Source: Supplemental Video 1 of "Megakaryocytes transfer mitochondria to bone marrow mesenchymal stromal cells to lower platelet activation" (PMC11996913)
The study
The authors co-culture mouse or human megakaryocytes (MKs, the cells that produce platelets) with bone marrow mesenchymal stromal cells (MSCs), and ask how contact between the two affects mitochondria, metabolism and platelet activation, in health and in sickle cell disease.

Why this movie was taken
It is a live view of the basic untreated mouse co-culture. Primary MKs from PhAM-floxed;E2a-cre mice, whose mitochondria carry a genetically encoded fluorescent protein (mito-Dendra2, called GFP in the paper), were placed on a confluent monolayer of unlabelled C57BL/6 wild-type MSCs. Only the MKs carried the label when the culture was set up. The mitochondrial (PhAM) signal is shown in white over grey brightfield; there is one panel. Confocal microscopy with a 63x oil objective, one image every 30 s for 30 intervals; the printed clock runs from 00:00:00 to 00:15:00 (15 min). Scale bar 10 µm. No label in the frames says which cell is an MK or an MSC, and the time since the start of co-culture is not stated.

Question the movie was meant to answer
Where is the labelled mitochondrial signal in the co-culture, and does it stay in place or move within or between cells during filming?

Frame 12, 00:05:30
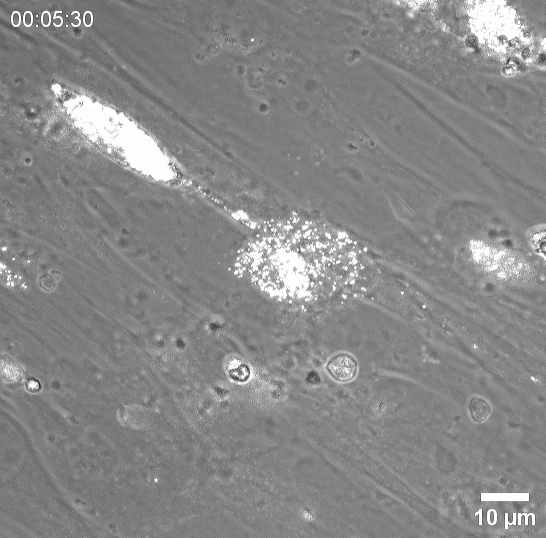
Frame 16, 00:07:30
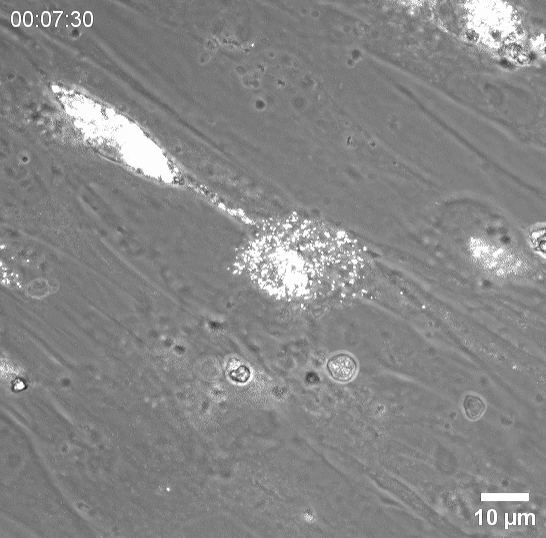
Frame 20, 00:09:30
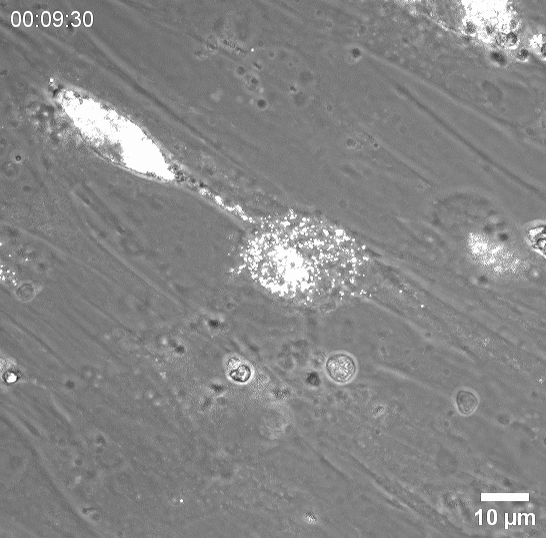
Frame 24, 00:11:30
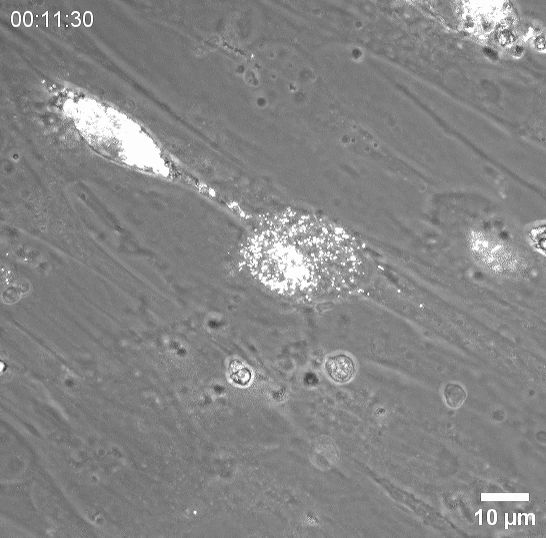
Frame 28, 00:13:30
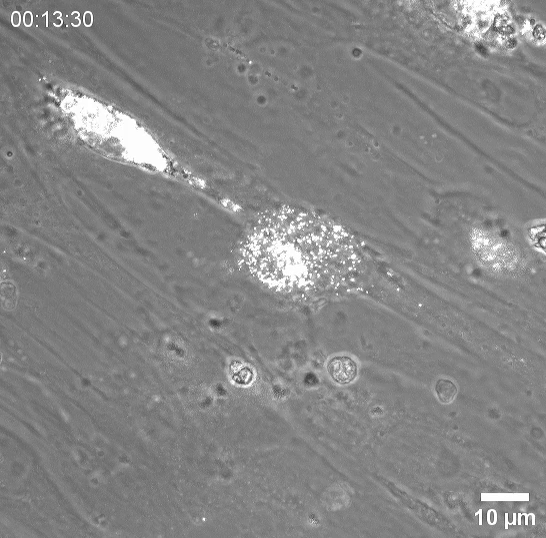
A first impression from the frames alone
Mitochondria packed at the contact spread back toward the elongated body, opposite to delivery. Seen: the compact labelled swelling at the junction (to 5:30) opens into a row, parts into clusters by about 11:30, and ends as separate bodies along the process at 15:00. Its leading end moves roughly 10 µm toward the elongated body and a signal-free gap opens at the central cell. Inference: slow motor transport, cytoplasmic flow or process stretching. The background leads one to expect movement toward the stromal partner, so reversal or retrieval from a contact would be notable. No crossing is seen.

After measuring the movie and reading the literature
Packed mitochondria leave a cell contact and spread
In the one cell process filmed, a clump of labelled mitochondria beside a neighbouring cell breaks up and spreads several micrometres along the process, away from the contact; which cell is the donor is unknown, so this cannot be called mitochondria being taken back.

What cannot be tested comes first: nothing identifies the megakaryocyte or the stromal cell, no membrane dye marks the process, and there is no depth. So 'opposite to delivery' is not established.

The movement itself is real, in one process of one movie. For six minutes a lump of labelled mitochondria sits where the process meets the central cell. Around frame 13 its front opens toward the elongated body; by about frame 24 it has split into clusters, and at 15:00 they are strung along the process. In automatic linking 5 of 5 bright tracks go toward the elongated body, one of them barely. The lead cluster covers 4.4 µm automatically and 5.9 µm by hand, relative to the central cell; 9.9 µm is an upper figure, from first edge to last centre. A label-free stretch of about 5 µm opens beside the central cell.

The cells separate by only 1.1 µm, so stretching does not explain it. The low background moves the other way, though the upper background tracks poorly. In the tail on the other side of the central cell, the same kymograph shows two parked spots and one moving outward. Fading and saturation are heavy and may exaggerate the gap.

The cause is open. I favour redistribution of process contents, about 50%. An extra test narrowed this: only 2 of 4 unlabelled dark features moved the same way, more slowly than the lead mitochondria, and 2 stayed still. The pale outline also fades next to the central cell, which favours partial retraction, about 30%, although a faint outline persists within the gap. Selective retrieval of mitochondria is possible, about 12%.

If the elongated body is the megakaryocyte, this is backward movement; if the central cell is, it is movement toward the partner; if both are, it says nothing about transfer. No crossing is seen.

It repeats in 0 of 3 other movies opened, none with a comparable process. In Video 2 one photoconverted fragment reaches the MSC edge and does not return.

The paper cites the movie only as evidence of transfer. The figures I opened, Figs. 1, 3 and 7 and Supplemental Figs. 1, 2 and 8, do not show this process or plot direction. The nearest paper opened already reports slow, stop-start, two-way mitochondrial transport in nanotubes, and about 1 µm/min is known in cell bridges. What is new is one further example in this co-culture, useful mainly as a caution: the clearest process in this movie shows mitochondria spreading away from a contact, with no visible crossing.

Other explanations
1) Partial retraction of the process or its tip, about 30% (raised). For: the gap opens at the contact, and the pale outline of the process weakens there: contrast 0.7-9 grey levels at strip position 105 against 39-61 at 60-70 px in frames 27-31 (61-72 px includes mitochondria in some frames). Against: a fainter outline of 15-18 levels persists at 95-100 px in frame 31, inside the gap; front and rear move at different speeds. Needs a membrane dye. 2) Mitochondria-specific motor retrieval, about 12%. For: the mitochondrial front moved first, 2 of 4 dark features stayed still. Against: 2 of 4 dark features moved the same way; no crossing or uptake seen. 3) Passive stretching or drift, about 4%. Against: cells separate by 1.1 µm; low-field background opposite, though the upper background is poorly tracked. 4) Focus change or bleaching as the whole cause, about 4%. Against: clusters tracked frame to frame; but fading may exaggerate the gap and breakup, and z was not recorded.

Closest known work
Nearest opened: PMC11011538 (passages), mitochondria in B-lymphoma nanotubes move in one or both directions, stop-start, about 28 nm/s (1.7 µm/min), with kinesin and myosin VI. Same: slow, pausing movement possible in either direction. Differs: cell type, identified nanotubes, inhibitors. PMC8349290 (opened, passages): bridges between senescent cells, about 1 µm/min, unidirectional. Same order of speed; differs in that no reversal was seen. PMC6194603 (opened, passages): megakaryocyte proplatelet-like processes with swellings that retract after raised microtubule acetylation; no mitochondrial tracking in the passages read. PMC11996913 (source). Recalled from memory and not tested: two-way organelle movement in proplatelets (Richardson et al., Blood 2005). Left as new: only one example, in a megakaryocyte-stromal co-culture, of a packed swelling at a contact dispersing away from it.

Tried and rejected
Drift and stretching between the cells: rejected. Repeated frames: none. Mass balance: abandoned for saturation and fading. Patch correlation: noisy for small features, 0 px median at the parked swelling before frame 13 and about -1 px/frame after. First tracking script failed. Inward withdrawal of all labelled spots: rejected by the opposite tail. My first claim that dark granules share the mitochondrial speed rested on one granule; linking gave 2 of 4 moving and slower, so it was narrowed. My first claim that the process still reaches the central cell was weakened by the outline test. Video 2 red-spot tracking mixed MK and fragment after frame 19, so direction was judged by eye.

